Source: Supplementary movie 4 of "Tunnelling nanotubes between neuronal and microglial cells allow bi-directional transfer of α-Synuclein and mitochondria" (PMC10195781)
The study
The authors co-culture two human cell lines, SH-SY5Y neuroblastoma cells (called neuronal cells) and HMC3 microglia, and study tunnelling nanotubes (TNTs), thin F-actin-containing membrane bridges between cells, and what they may carry.

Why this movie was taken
It is a live-imaging companion to counts made in fixed co-cultures. Neuronal cells were loaded beforehand with fluorescent α-synuclein fibrils (α-Syn488, green). Microglia were labelled beforehand with MitoTracker Red CMXRos (mitochondria, red). The two were grown together for 24 h, then filmed on a spinning disk microscope (60X oil objective), one image per minute for 30 min. It is a single panel with both colours overlaid; no actin or membrane channel is listed for it. Green and yellow arrowheads mark distinct α-synuclein particles; a gray arrowhead marks a mitochondrial particle. The printed clock runs from 00:00:00 to 00:30:00. Scale bar 10 µm.

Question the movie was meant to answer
Do α-synuclein particles and mitochondria in the thin connection between a neuronal cell and a microglial cell change position over time, and if so, in which direction does each go?

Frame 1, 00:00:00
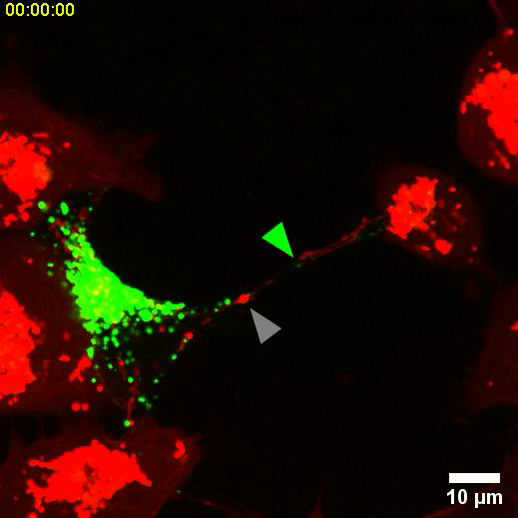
A neuronal cell packed with α-synuclein fibrils sits among several microglia, and a thin bridge roughly 40 µm long links it to a more distant microglial cell. In other work, internalised fibrils collect largely in endosomes and lysosomes. The neuronal cell fits that, with its α-Syn488 crowded into a dense mass around the cell body and separate vesicle-like puncta spreading into its processes. The microglia keep their MitoTracker-labelled mitochondria mostly clustered in the cell body.

TNTs are F-actin bridges that can carry organelles and aggregates between cells, probably by motor-driven transport. Here the bridge already holds both cargoes. Elongated mitochondria extend from the microglial side, a compact mitochondrial particle lies nearer the neuronal cell, and a faint α-synuclein particle sits near the middle, with further faint puncta close to the microglial cell body. Labelled mitochondria also lie among the neuronal cell's puncta. They may have been transferred during the 24 h co-culture, but overlapping microglia or leaked dye could also explain them.

The movie will test whether each cargo moves, and which way. One frame gives position, not direction. Without an actin or membrane channel, it also cannot show whether this bridge is a TNT, a neurite or a microglial process, or whether it is open at both ends.

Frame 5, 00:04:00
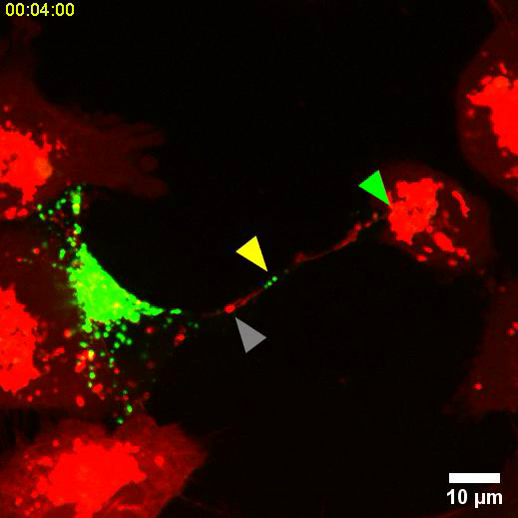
The bridge is carrying cargo both ways, although the first α-synuclein track is only secure for its opening steps. That particle advances toward the distant microglia by about 6 µm to 1 min and 2 µm more to 2 min, fading as it goes. Its marker then jumps about 11 µm, but a brighter pair of puncta already sat ahead of it at 2 min, so the punctum marked at 3 min may be a different one. At 4 min the marker reaches the edge of the mitochondria-rich cell body, yet the nearest resolved punctum has not advanced and lies just short of the cell. The second particle, marked from 1 min, starts on the neuronal side of the compact mitochondrial particle and is beyond it by 2 min. It advances until 3 min, then slips back about 3 µm by 4 min, now among several similar puncta, so its identity is less certain. The mitochondrial particle drifts about 5 µm toward the neuronal cell by 3 min, then gives back about 2 µm.

Cargoes moving oppositely in one bridge argue against bulk flow or drift of the whole bridge. Runs, pauses and reversals suggest separate motor attachment, on actin or microtubules, though one-minute sampling hides true speeds. Surface movement remains possible, and entry into the microglial cytoplasm is not resolved.

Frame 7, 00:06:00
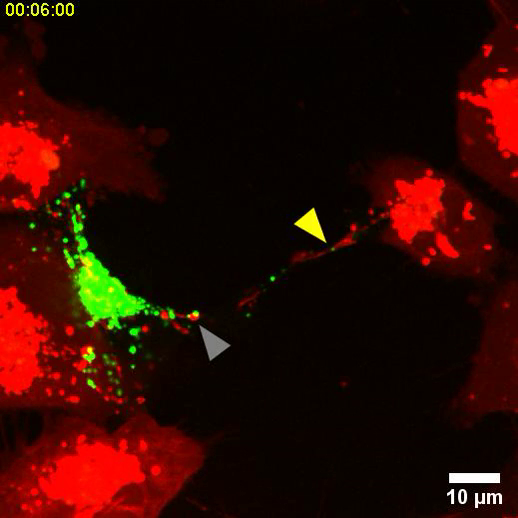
The bridge's two-way traffic becomes clearer. After its earlier hesitation, the compact mitochondrial particle commits to the neuronal side, moving about 5 µm and then 2 µm toward the neuronal cell. It leaves the elongated mitochondrion it had appeared joined to and ends beside or over α-synuclein puncta at the neuronal process. Its thin labelled tail points toward the neuronal cell at 5 min, as if a motor were pulling the leading end. Either fission or separation of two touching mitochondria could explain the parting. Overlap with α-synuclein at this resolution does not show binding or entry into neuronal cytoplasm.

The second marked α-synuclein particle resumes toward the microglia, advancing roughly 3–5 µm and then nearly 10 µm. That last step is uncertain, because a faint punctum already ahead at 5 min could instead be the one marked at 6 min. The elongated mitochondria beside it barely shift, further favouring independent transport. The first particle is no longer marked at the microglial cell body, so its fate is unresolved.

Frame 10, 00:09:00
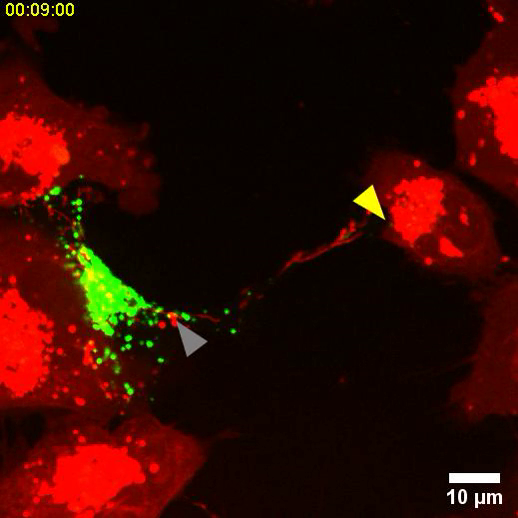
The second α-synuclein particle nears the end of its crossing as the mitochondrial particle joins the neuronal side. The α-synuclein particle now advances about 3 µm and then 4 µm per minute, past the elongated mitochondria to the microglial end of the bridge by 8 min. Its marker moves about 5 µm more to the edge of the distant cell body at 9 min, but the signal there is barely above the texture of the cell edge, so this last step is uncertain. Continuous progress to 8 min fits a persistently engaged motor; entry into the cytoplasm cannot be seen.

The mitochondrial particle pauses until 7 min, covers about 3–4 µm in one step to 8 min, then almost stops among other labelled mitochondria and neuronal α-synuclein, where it is probably crowded or docked. It touches a similar body there, so its exact identity is briefly unclear. A second, thread-like mitochondrion also heads that way from mid-bridge, leaving fragments behind, by fission or separation, and the elongated mitochondria on the microglial side extend a tip about 4 µm neuronward at 8 min.

α-Synuclein traffic is not simply one-way: a bright mid-bridge punctum apparently moves about 6–7 µm toward the neuronal cell between 6 and 7 min, then nearly stops. If it is the same punctum, direction is probably set by each carrier's motors rather than by cargo type alone.

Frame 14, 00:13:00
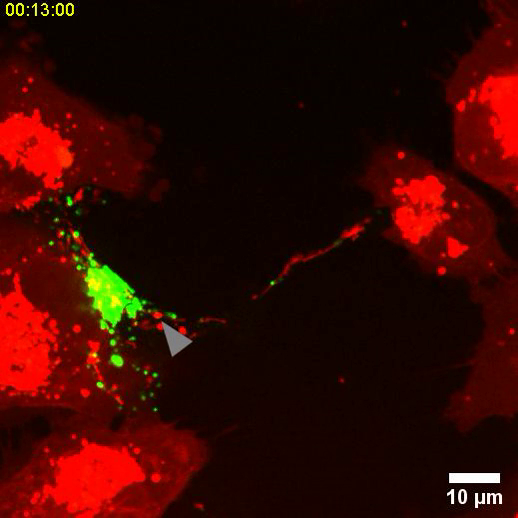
The mitochondrial particle is settling into the neuronal process while the bridge keeps sorting cargo both ways. It creeps only about 1 µm by 12 min, then about 2 µm more by 13 min, still short of the dense α-synuclein mass. Such slow, halting movement suggests crowding or docking rather than sustained motor runs, though its position among neuronal puncta still does not prove entry into the cytoplasm.

Labelled mitochondrial fragments from mid-bridge also shift toward the neuronal cell by 11 min. Between 12 and 13 min the elongated mitochondria on the microglial side send out a thin tip about 6 µm the same way. This favours pulling on individual mitochondria.

α-Synuclein traffic stays mixed. One punctum probably moves about 5 µm toward the microglia by 10 min, then parks beside the mitochondria, while brighter puncta nearer the neuron move about 3–4 µm back to it. The second tracked particle is no longer marked. At 10 min a punctum brighter than its last faint trace lies in the bridge just short of the microglial cell body, and at 11 min another lies about 9 µm back. Either could be a particle turning round, or a different one, so delivery into the microglial cell remains unresolved.

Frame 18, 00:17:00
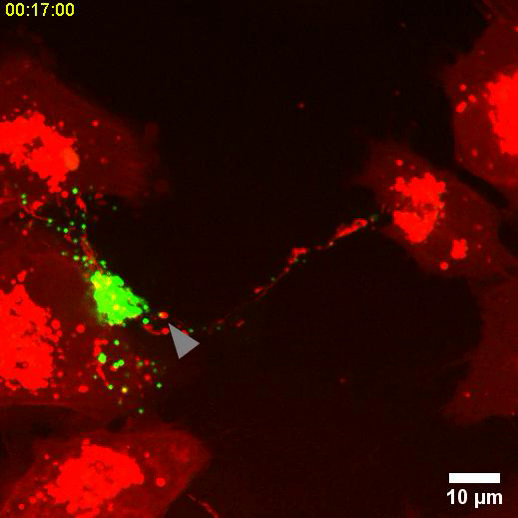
The mitochondrial particle has stopped travelling and stays parked in the neuronal process, while cargo in the bridge keeps rearranging. It holds position through 15 min, then ends about 1 µm farther from the neuronal cell. The α-synuclein mass shifts similarly, so this small setback need not be motor-driven. An α-synuclein punctum overlaps it at 16 min, but one meeting does not show attachment.

By 14 min, a gap splits the microglial-side mitochondria: one group remains near the microglial cell body while another extends thin strands and fragments several micrometres toward the neuron by 15–17 min. Fission or touching mitochondria pulling apart could explain this. The thread already on the neuronal side is not traceable after 15 min.

Faint α-synuclein puncta occupy both ends of the bridge at 17 min, but their paths between frames are ambiguous. Below the neuronal cell body, puncta rearrange every minute into lines, probably vesicles moving along cytoskeletal tracks, although focus changes may contribute. Delivery into microglial cytoplasm remains unresolved.

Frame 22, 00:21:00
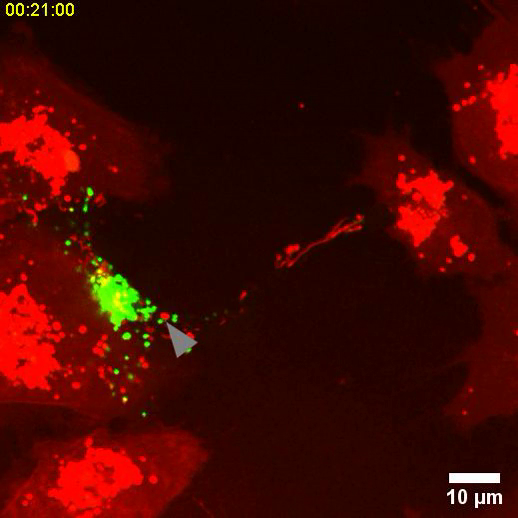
The elongated mitochondria in the bridge are drawn out toward the neuronal cell and touch a separate compact mitochondrion, while the tracked particle stays parked. By 18–19 min thin strands span much of the gap reported at 14–17 min, so its mitochondria may have been overlapping or rejoined rather than permanently divided. The compact mitochondrion already lies beside the strand at 17 min and stands clear of the strand tip, by about 1 µm, at 18 min. At 19 min the two meet end to end, with an α-synuclein punctum at the junction. By 20 min the strand tip lies about 5–6 µm back toward the microglia while the compact mitochondrion stays, and it shifts about 1 µm neuronward by 21 min. Because it was there before they met, the parting is more probably two touching mitochondria separating than a bulb pinched off a tubule, although brief fusion and fission between frames cannot be excluded. The remaining strands lie side by side.

The tracked mitochondrion stays within about 1 µm, although α-synuclein puncta beside it change every minute. One overlaps it at 20 min and they look separate at 21 min, favouring passing encounters over stable co-transport. Faint α-synuclein puncta persist on the neuronal half of the bridge, but their direction cannot be followed, and no delivery into the microglial cytoplasm is resolved.

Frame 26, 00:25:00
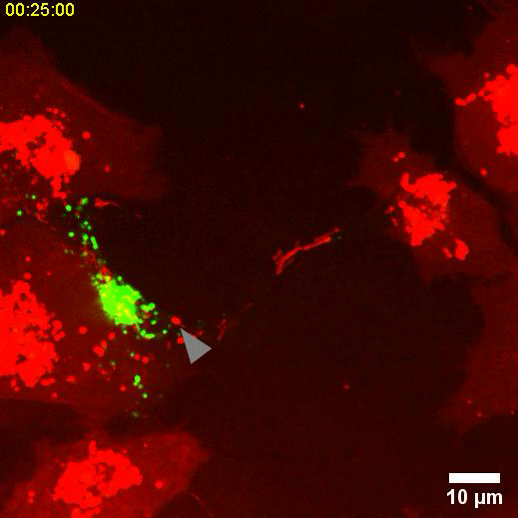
The mitochondria in the bridge are again moving toward the neuronal cell, and this time the trailing ends follow. The compact mitochondrion that parted from the strands goes first, about 2 µm by 23 min and 3 µm more by 24 min, reaching the threads at the neuronal process, where it is lost by 25 min. From 22 to 25 min the microglial-side tips of the long mitochondria withdraw about 6–7 µm neuronward. At 24 min a thin strand spans most of the gap, reaching toward the neuronal process, but by 25 min the gap is back and separate threads lie nearer the neuron. Motors drawing out a thin tubule that breaks or recoils would fit; touching mitochondria separating, or a strand leaving focus, remain possible.

The tracked mitochondrial particle creeps about 2.5 µm away from the neuronal cell body, roughly 0.6 µm per minute. The α-synuclein mass shifts about 1 µm the same way, so cell movement explains only part of this, and the particle is still free to move. α-Synuclein overlaps the particle at 22 min and has separated by 23 min, again favouring a passing encounter. Faint α-synuclein remains near the bridge mitochondria, but its direction and delivery to the microglia are unresolved.

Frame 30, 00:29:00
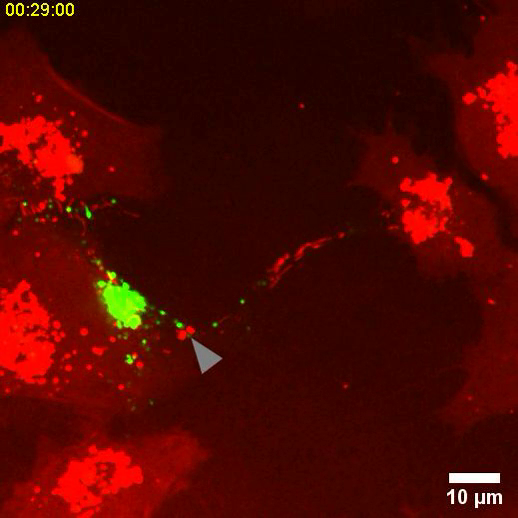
The tracked mitochondrion is now moving back along the bridge, so its neuronward trip was not a stable delivery. It shifts about 3 µm farther from the neuronal cell body, mostly in two steps (to 26 min and to 29 min) with near-pauses between, while the α-synuclein mass moves less than 1 µm. That fits intermittent motor attachment, although slackening of the process could contribute. At 29 min it almost touches a neighbouring mitochondrion of similar size, so the last step rests on which body is which. α-Synuclein overlaps it at 26 min and has largely separated by 27 min, another passing encounter.

The bridge mitochondria again reach neuronward: their neuronal-side tips lie about 6 µm farther on by 26 min and stay extended at 27 min. By 28 min the leading pieces stand apart from strands that end about 5 µm behind them, and at 29 min those pieces are no longer visible at that spot. They may have parted by fission, simply separated, or left focus.

By 29 min α-synuclein puncta are strung from the neuronal cell to these mitochondria, probably a fresh supply, though individual paths are ambiguous. A faint punctum beyond them probably advances toward the microglia between 26 and 28 min, but no entry is resolved. At the edge of the neuronal mass some α-synuclein appears as a ring about 2 µm across, which would fit storage in an enlarged endosome or lysosome.

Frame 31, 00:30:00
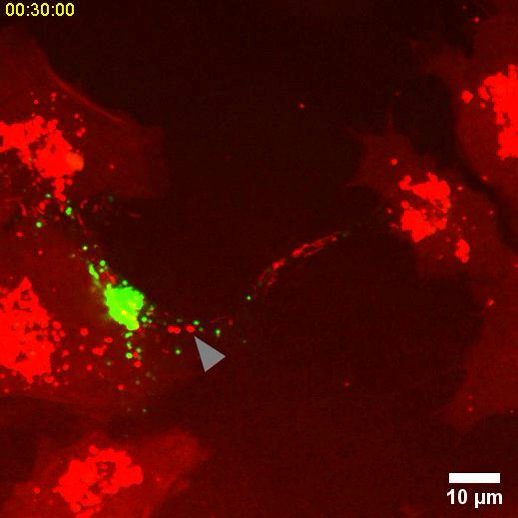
The tracked mitochondrion pauses while its neighbour heads for the neuronal cell, so adjacent mitochondria are still being moved independently. The two bodies nearly touching at 29 min part: the outer one, nearest the marker, stays within about 0.5 µm, while the inner one moves about 2 µm neuronward and now looks like a doublet. The neuronal α-synuclein mass shifts less, so this fits separate motor attachment, and the retreat reported at 29 min did not continue.

A bright mid-bridge α-synuclein punctum probably advances about 1.5 µm toward the distant microglia. Another appears just beyond the tracked mitochondrion without overlapping it. Bridge mitochondria loosen into strands and again extend 2–3 µm neuronward.

Overall, the movie shows both cargoes changing position: marked α-synuclein particles toward the microglia, and the marked mitochondrion net neuronward despite partial return. Unmarked α-synuclein also moves the other way, so direction is a bias rather than a rule. Cytoplasmic delivery and the bridge's TNT identity remain unproven here.

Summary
The bridge between the α-Syn488-loaded neuronal cell and a distant microglial cell works as a two-way track on which each cargo moves independently. The first marked α-synuclein particle travels about 8 µm from mid-bridge toward the microglia by 2 min; its marker reaches the cell edge at 4 min, but other puncta already lay ahead, so that arrival is uncertain. The second, starting near the neuronal end, apparently makes most of the same crossing by 8–9 min, becoming very faint. Meanwhile the marked mitochondrion moves neuronward, about 10 µm by 6 min. It reaches the puncta of the neuronal process, slows, and stalls at 13–17 min. It then creeps back from about 21 to 29 min and pauses at 30 min. Longer mitochondria repeatedly reach neuronward and retract or part (18–20, 24–25 and 26–29 min), and by 25 min they have left the microglial end of the bridge. Opposite movements, pauses and reversals argue against bulk flow and probably reflect separate motor attachment; in B-lymphoma nanotubes, mitochondria also move in both directions with frequent stops, using kinesin and myosin VI (PMC11011538). This movie identifies neither the motors nor the filaments.

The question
Yes, both cargoes change position. The marked α-synuclein goes from the neuronal side toward the microglia (securely at 0–2 min for the first particle, probably at 1–8 min for the second). The marked mitochondrion goes toward the neuronal cell (mostly 0–9 min) and ends about 12 µm from its start, after giving back several micrometres between 21 and 29 min. The movie answers the question well for the mitochondrion, despite neighbours touching it at 8–9 and 29 min, and partly for α-synuclein, because particles are faint, one-minute gaps leave identity uncertain (notably 2–4, 5–6 and 8–9 min), and unmarked puncta appear to move both ways. It shows transport along a bridge, not delivery into cytoplasm. Without an actin or membrane channel, it cannot establish that the bridge is a TNT. MitoTracker can also pass between co-cultured cells without mitochondria (PMC13030966), so the label alone does not prove that a bridge mitochondrion came from the microglia.

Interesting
First, bridge mitochondria stretch, part and shift neuronward. A compact one touches a strand at 19 min, separates, and then travels about 5 µm neuronward from 22 to 24 min. It was already a separate body at 17–18 min, so touching mitochondria pulling apart explains this better than fission. I am confident of the shape changes, less so of any fission. Faster 3D imaging with Drp1, Miro1 or motor inhibition would test it.

Second, the tracked mitochondrion meets several α-synuclein puncta (16, 20, 22 and 26 min) but separates within about a minute, and later reverses. This suggests separate carriers and reversible motor engagement rather than stable co-transport. Confidence is moderate. Two-colour tracking every second, with Rab7 or LAMP1 and microtubule labels, would test it.

Third, the bright neuronal α-synuclein mass shrinks steadily from the first minutes, to about half its area by 13 min and a third by 30 min, as the bridge's cargo path becomes more curved. A loaded neuronal cell in the authors' companion movie shrinks about twofold in the same way, so bleaching or light exposure is at least as likely as process retraction or vesicles clustering near the nucleus. MitoTracker signal in the microglial cytoplasm also rises two- to threefold by about 9 min, which could mean dye leaving stressed mitochondria, although the cell-free background rises too and display rescaling may contribute. Confidence in a biological cause is low. Membrane labelling, z-stacks and low-light controls would separate these.

